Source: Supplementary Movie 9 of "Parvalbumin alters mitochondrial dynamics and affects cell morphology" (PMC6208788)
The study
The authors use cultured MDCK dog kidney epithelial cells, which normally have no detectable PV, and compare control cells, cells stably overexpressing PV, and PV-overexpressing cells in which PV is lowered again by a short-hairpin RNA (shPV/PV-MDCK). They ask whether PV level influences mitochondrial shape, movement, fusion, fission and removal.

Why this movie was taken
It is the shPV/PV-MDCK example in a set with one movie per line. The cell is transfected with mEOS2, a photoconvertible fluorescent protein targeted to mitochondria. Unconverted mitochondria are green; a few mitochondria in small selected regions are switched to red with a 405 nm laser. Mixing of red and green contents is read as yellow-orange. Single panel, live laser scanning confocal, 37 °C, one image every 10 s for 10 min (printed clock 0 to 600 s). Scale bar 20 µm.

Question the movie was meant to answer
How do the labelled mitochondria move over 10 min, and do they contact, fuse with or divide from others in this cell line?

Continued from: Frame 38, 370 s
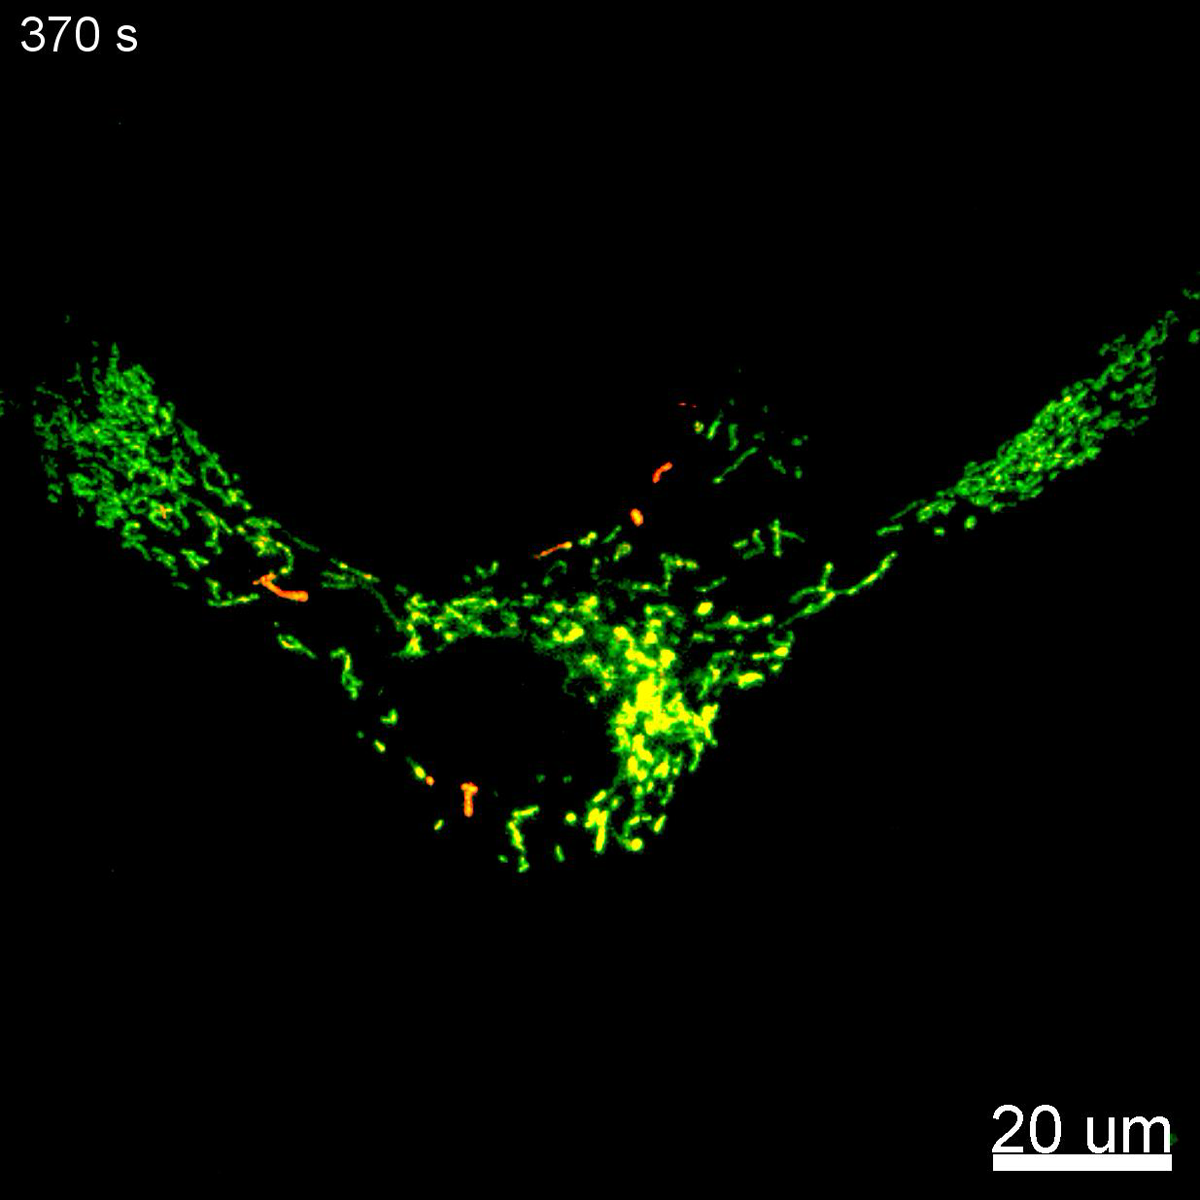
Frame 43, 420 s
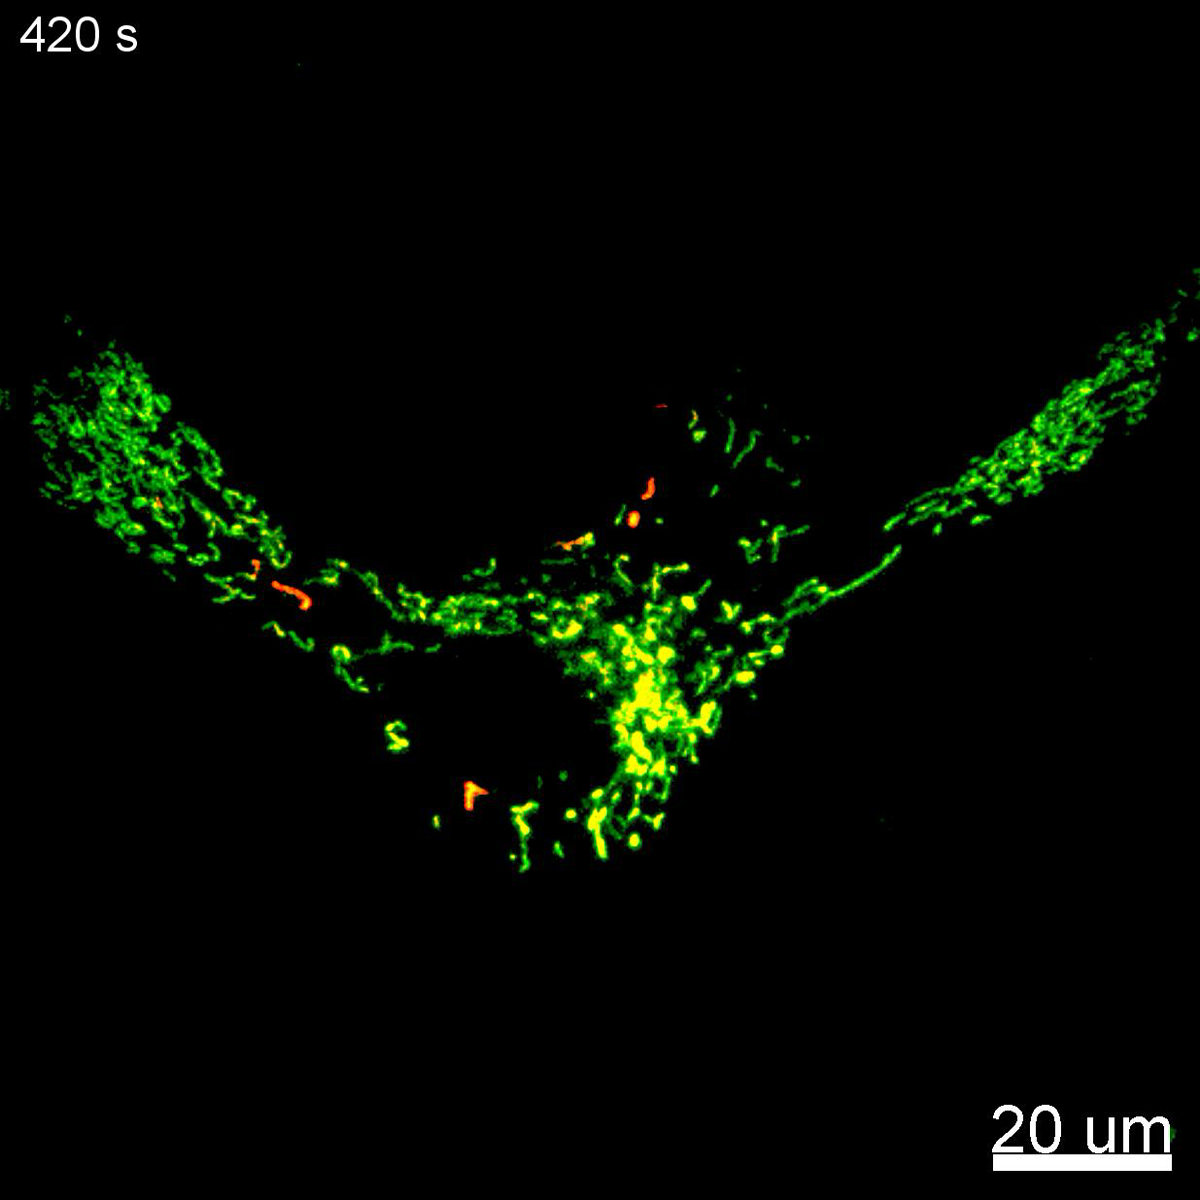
Contacts in this shPV/PV-MDCK cell keep forming and breaking without clear matrix exchange. At the extension's base, the joined converted arc and rod stretch apart until about 400 s, linked by a thin stretch of mostly unconverted signal, then by 410 s part into a short hook and a rod, roughly 2 µm apart at 420 s. Either motors pulled a fused mitochondrion until it divided, or touching ones slid apart; the unconverted link favours separate neighbours.

Near the probable nucleus, the unconverted piece leaves the small round mitochondrion by 380 s and gathers with its neighbours into a compact bent form, so that contact was transient. The round one drifts toward them and is no longer distinguishable at 420 s; it may have left the focal plane or joined a neighbour. The branched mitochondrion mainly changes shape, pushing out a side arm.

The outer rod backs to within a micrometre or two of its bulb but stays separate, while its detached tip drifts about 3 µm away from the unconverted threads. A short unconverted rod, about 3 µm long, comes up from the cell body and lies beside the bulb by 420 s, still fully distinct from both converted mitochondria. The earlier fusion candidate shortens against its unconverted bead from about 410 s and looks mixed where they touch, reviving the possibility of fusion, although overlap remains equally plausible.

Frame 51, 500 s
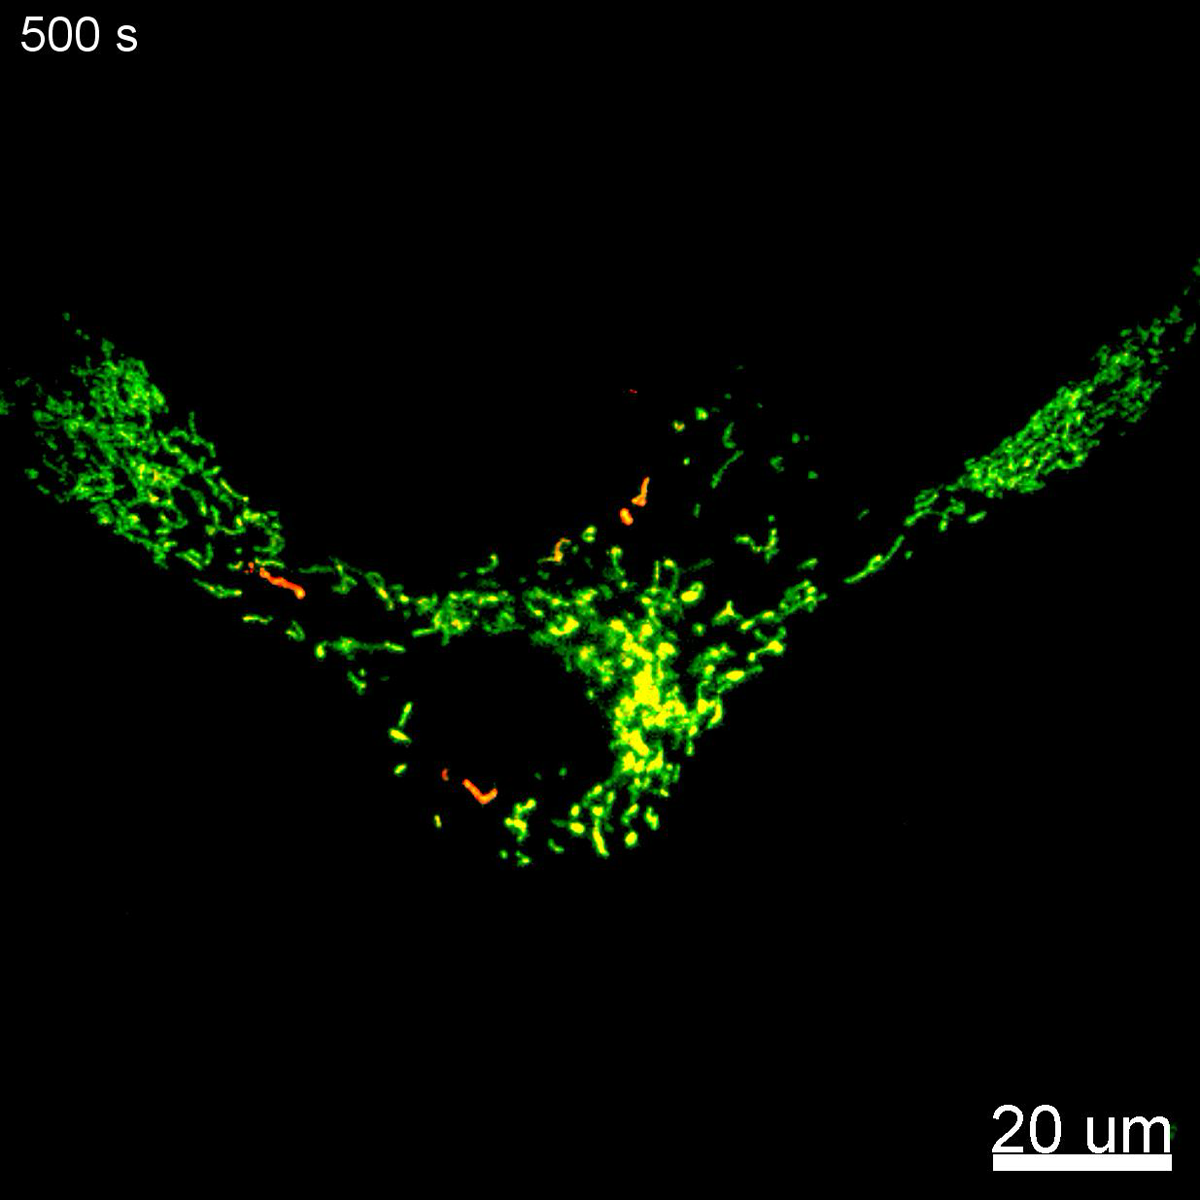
Fusion now has its best support in the movie. The short unconverted rod moves from the bulb's side to meet the outer converted rod end to end at 440 s and lies along it at 450–470 s, still distinct. At 480–490 s the pair is one forked, patchily mixed body, and by 500 s it is evenly mixed and no separate unconverted partner remains. Its unconverted signal has risen from about 0.35 to 0.6 of its converted signal, an increase matching what the lost partner carried, while the bulb did not change; simple overlap would not even out this way. The outer rod also presses against the bulb at 450–460 s and separates by 480 s, without altering it.

The older fusion candidate leaves its bead by 440 s and meets a second, thin unconverted mitochondrion at one end. The two merge between 450 and 470 s into a single thicker body, still more mixed at 500 s, which again favours fusion, less securely because neighbours lie close.

Beside the probable nucleus, the branched mitochondrion unfolds into a tapered rod about 6 µm long with a pinched end at 430 s, and by 440 s a small converted piece is parted from it by 2–3 µm. This is probably fission, although the lost round mitochondrion could have returned there. At the extension's base, a fine converted thread again bridges hook and rod; the detached outer tip drifts roughly 3 µm farther and flickers in brightness.

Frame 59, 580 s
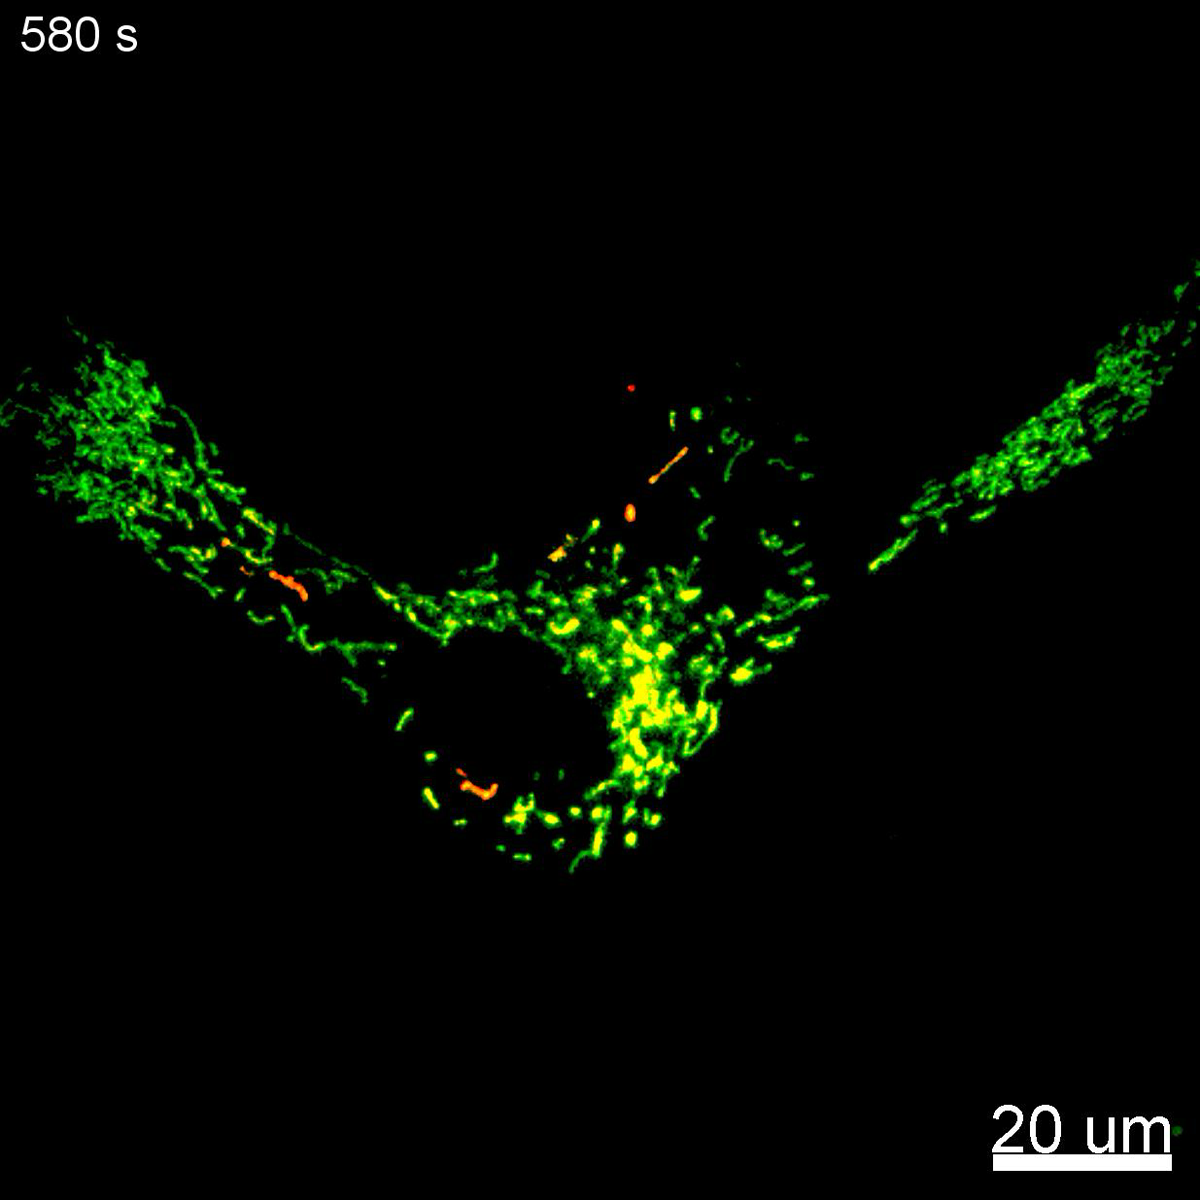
Transport now separates the outer rod cleanly from its bulb, and the mixed signal goes with it. By 530 s the rod stretches outward with a bead at its base and a neck so fine it nearly breaks, but it stays joined; by 580 s it is a thin thread about 5 µm long, some 4 µm from the bulb. It keeps about 0.6 as much unconverted as converted signal and no unconverted partner lies on it, so the mixing outlasts any overlap and supports true matrix sharing. Thinning is an unlikely cause, because the thin detached tip remains almost purely converted. The older fusion candidate stays compact and even more strongly mixed beside unconverted neighbours, so fusion is likely there too.

Beside the probable nucleus, the small converted piece returns to touch the larger one at 540 s, stays close to it through 570 s and shows a gap again by 580 s. Both were converted, so brief refusion and contact look alike. At the extension's base, the converted cluster at the rod's outer end comes apart at 540 s into the rod and two small pieces, and one of these moves about 3 µm farther out by 550 s; it either divided off or had only been touching. By 580 s it lies against an unconverted neighbour and looks more mixed. The detached tip brightens again and rounds up, so its earlier fading was probably loss of focus rather than removal.

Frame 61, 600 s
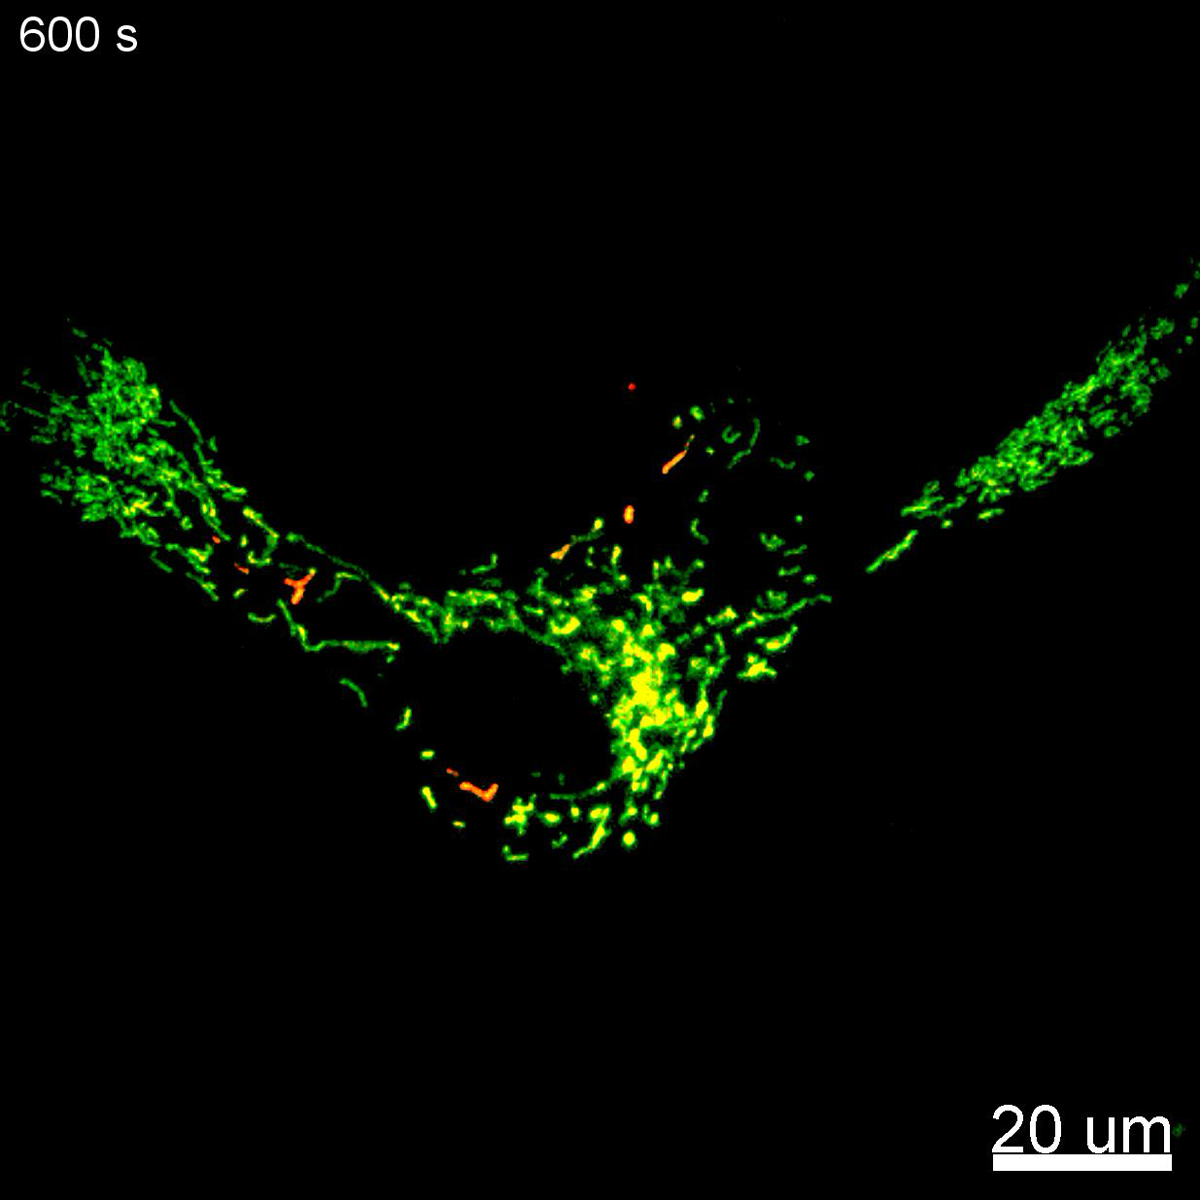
Contact between mitochondria remains brief and reversible through the end of the movie. Beside the probable nucleus, the small converted piece touches the larger one once more at 590 s and lies about a micrometre farther off at 600 s, leaving a gap, so these meetings are probably contacts, or fusions quickly undone by fission. At the extension's base, the converted rod curls by 590 s, then forms a compact three-armed shape. The small piece farther out shifts about a micrometre and again looks mostly converted, so its mixed look at 580 s was probably overlap.

The outer rod moves away from its bulb while thickening and shortening, and stays evenly mixed. A faint, mostly unconverted tail appears at its leading end; that boundary suggests a touching neighbour more than shared matrix. The older fusion candidate stretches at 590 s, then shortens against an unconverted thread, still mixed but distinct from it.

Over 10 min this shPV/PV-MDCK cell showed frequent transport and contact, at least two clear divisions, one well-supported fusion and one or two likely ones. Any effect of PV requires comparison with the other lines.

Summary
Mitochondria in this shPV/PV-MDCK cell are mostly separate organelles that move, touch, divide and sometimes fuse. In other mammalian cells, motors move them along microtubules, Drp1 divides them, and mitofusins and OPA1 fuse them; none of these is labelled here. Mitochondria crowd beside the probable nucleus and at the ends of two extensions, and this layout persists for 10 min. The laser converts three small groups between 10 and 20 s. One outer mitochondrion divides between 80 and 90 s; its fragment moves away at a few tenths of a micrometre per second and meets unconverted neighbours from 180 s. Another is drawn thin and sheds its tip by about 330 s. At the extension's base, converted pieces repeatedly meet and part, and a small one breaks off near 250 s. From 440 s the outer rod meets a short unconverted rod; by 500 s the two are one evenly mixed body, and remain so to the end. At 600 s most converted mitochondria are still distinct, so widespread matrix exchange did not occur.

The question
The movie largely answers this for one cell. Movement is clear: converted mitochondria bend, stretch and travel several micrometres while others barely shift (compare 160, 370 and 600 s). Contacts are frequent and mostly brief, at all three sites. Division is well supported at 80–90 s and about 330 s, and probable at the extension's base (30–40 s and 240–250 s) and near the probable nucleus (430–440 s). Fusion is well supported once: the outer rod's unconverted signal rises from about 0.35 to 0.6 of its converted signal, the gain matches the partner that vanished, and the bulb beside it stays constant. It is likely for the older fragment, which merges with a thin unconverted mitochondrion at 440–470 s and stays mixed, and possible for the thin piece at the extension's base (140–190 s). Other contacts, such as the unconverted piece crossing the branched mitochondrion at 280–350 s, left no mixing. Saturated brightness, incomplete conversion and overlap limit all these readings. A single cell cannot give rates or show an effect of PV.

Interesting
Pulling may help mitochondria divide. The outer rod grows a narrow leading tail by 300 s, the tip detaches by about 330 s, and the rear draws back about 2 µm; at the extension's base a fine thread likewise breaks off at 240–250 s. Force-driven tail shedding of this kind is known from other cultured cells, where it needs Drp1 (PMC10998583). I am fairly confident of the shapes, less of the force. Labelled Drp1 and microtubules, with kinesin knockdown, would test whether tension thins the neck before the cut.

The detached tip may be a small, isolated mitochondrion. It drifts away, rounds up and stays almost purely converted to 600 s, while its parent rod became mixed. That difference fits fusion by the rod alone and argues against a general drift of the signal, though very weak unconverted signal in the tip could go undetected. A membrane-potential dye, a mitochondrial DNA stain and longer imaging would show its condition and fate.

Mitochondria differ by region: bright, thick rods and dots near the probable nucleus, thinner forms packed at the extension ends. This could reflect local anchoring or energy demand. The pattern is clear but its cause is a guess, since cell thickness also affects brightness. Three-dimensional imaging, microtubule depolymerization and a local ATP sensor would separate these explanations.

